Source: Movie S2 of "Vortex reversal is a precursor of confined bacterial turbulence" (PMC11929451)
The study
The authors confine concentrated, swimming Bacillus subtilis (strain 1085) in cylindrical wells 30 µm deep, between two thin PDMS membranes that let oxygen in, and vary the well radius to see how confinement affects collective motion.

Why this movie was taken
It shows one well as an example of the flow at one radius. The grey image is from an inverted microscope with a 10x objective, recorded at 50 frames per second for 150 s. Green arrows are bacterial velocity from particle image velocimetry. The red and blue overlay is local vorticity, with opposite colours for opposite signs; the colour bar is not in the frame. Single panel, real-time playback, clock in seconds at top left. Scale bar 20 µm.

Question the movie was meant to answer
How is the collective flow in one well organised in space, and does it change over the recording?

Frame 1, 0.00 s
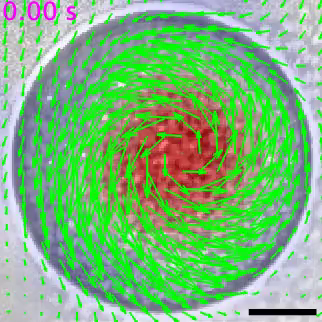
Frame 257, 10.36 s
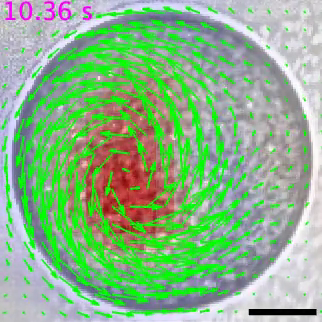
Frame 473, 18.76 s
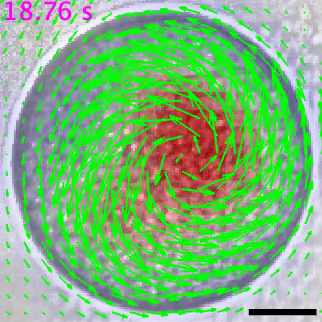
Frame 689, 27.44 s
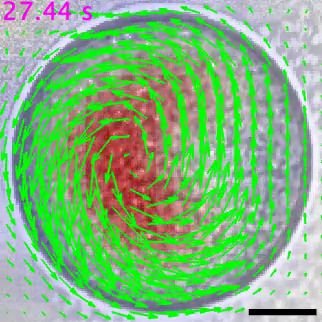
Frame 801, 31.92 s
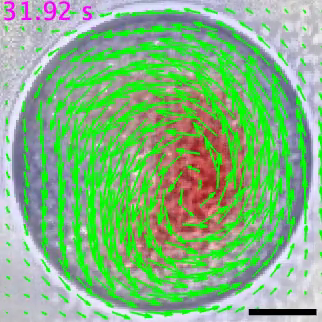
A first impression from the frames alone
An aborted reversal: a clockwise vortex about 40 µm across forms beside the counterclockwise one and loses within about a second. Seen: at 8.40 s a patch of opposite-sign vorticity lies inside the well, away from the wall layer, next to nearly stalled cells. The notes record a closed clockwise vortex at 8.68 s, three vortices at 8.96 s, and recovery by 10.36 s. It is the only closed counter-vortex in 150 s. The notes say that inner rotation in two other wells of this study keeps changing sign. Inference: this well sits just on the stable side of a reversing or multi-vortex state, and fluctuations briefly push it across. The event may show the pathway by which a reversal begins.

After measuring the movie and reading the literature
Stable bacterial vortex nearly loses its direction once
In one small well where swimming bacteria circle one way for 150 seconds, a strong vortex turning the opposite way formed once for about a second and cut the net rotation to roughly a quarter of its usual strength before the original direction recovered; whether this is the start of a reversal is not shown.

The tests the larger claim needs came out against it or could not be run. If this flow were the start of a reversal, its appearance should be followed by reversals elsewhere. In Movie S3, the reversing well, 4 of 17 such episodes were followed by a change of spin sign within 1.1 s, against 1.9 by chance (p = 0.13); two other wells gave 19 of 33 (16.4 by chance) and 19 of 41 (23.8 by chance). Counting events against radius in the about 400 wells of Movie S1 failed its positive control. Full-rate mode analysis is impossible here, because stored frames are 0.28 s apart.

What is seen is solid. The well is full of swimming Bacillus subtilis that circle counterclockwise for 150 s. Once, a patch of opposite rotation near the lower-left wall moves along the bottom, closes into a clockwise vortex at 8.68 s, shares the well with two counterclockwise cores at 8.96 s, and is gone by about 10.4 s. Net spin falls to 28% of its mean, the counter-vortex reaches 47% of the strength of the main one, and the off-centre mode takes 65% of the energy. The counter-circulating region is 43 µm across at its largest. It is the single strong counter-loop in 536 stored frames; one frame at 72.2 s reaches 6%. The authors' own spin trace for this well (Movie S2, R = 44.6 µm) has its lowest point at the same time, so bad velocity vectors are excluded. Spin never changes sign, so the well was not pushed across.

Why it happened is untested. The best S3 match, at 63.56 s, does lie shortly before a completed reversal (r = 0.98), and Fig. 1F prints a similar intermediate. But equally good matches occur in a turbulent well and in a well near 43 µm, and another deep loss of spin in this well, at 78-80 s, had essentially no counter-loop. Ordinary fluctuation of the collective flow is my leading reading (0.55), a failed reversal second (0.35).

The source paper plots the dip without comment (Fig. 1E), shows failed excursions in a larger well (Fig. 1F), and leaves noise near the transition to future work. What remains new is modest: the flow behind one plotted dip, and the result that this flow pattern is not a specific sign of reversal in three wells.

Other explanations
(1) Failed reversal, i.e. a noise-driven excursion along the path real reversals take in slightly larger wells: about 0.35. For: best S3 match is 63.56 s (r = 0.98), shortly before a completed reversal with a zero crossing near 63.8 s; Fig. 1F prints the same kind of intermediate; in S3 counter-loop strength rises as spin falls, median 0.56 below 15% of the S2 mean spin and 0.15 at 15-30%. Against: the look-ahead test above is not significant; spin did not cross zero; 1 event; closeness of this well to the reported 46-48 µm transition does not show that the event comes from it.
(2) The authors' deterministic three-mode resonance alone: about 0.07. For: the triad product is the second highest of the movie at 8.68 s. Against: correlation with the rate of change of mode 0 is only -0.02 to 0.04 in four movies. Sampling at 0.28 s is coarse, so undecided.
(3) Local activity or density change, or leakage: about 0.02. Energy falls to 0.22-0.28 of mean, and wells vary in density, but the counter-vortex has strong local vorticity.
(4) PIV failure: under 0.01, excluded by continuity over seven frames and by the authors' trace.

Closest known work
PMC11929451 (opened; the only paper opened): same well, same spin dip plotted, similar intermediate flow printed for a larger well. Left as new: the flow pattern and mode content behind that one dip, and the finding that this pattern does not predict a reversal in three other wells.
Abstracts only, not opened: PMC6203773, B. subtilis vortex lattice under pillars; PMC5095218, concentrated semen in an annulus with damped or sustained rotation oscillations. Neither opening mentions a failed reversal in one well. Four searches gave nothing closer; coverage is limited to the open collection. Reversals by viscoelasticity or density gradients (refs 33 and 34 of the source) are known to me only through its text.

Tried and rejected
My first draft favoured a failed reversal (0.65) on the match to S3 at 63.56 s; the look-ahead test did not support it and I lowered it. Template matching as a signature of reversal: rejected, since best matches are 0.97-0.99 in all three other wells. Triad term as predictor of spin change: no correlation. Optical flow on all wells of Movie S1 to count events against radius: positive control failed (best match to S2 0.56 by spin, 0.185 by field), so its counts are discarded. Radius trend: not established. The well near 43 µm has counter-loops above 0.3 in 49% of frames and 89 sign changes, which touches the reader's own refutation condition; the authors class wells this small as non-coherent random motion, recorded separately, so it is not a clean comparison.

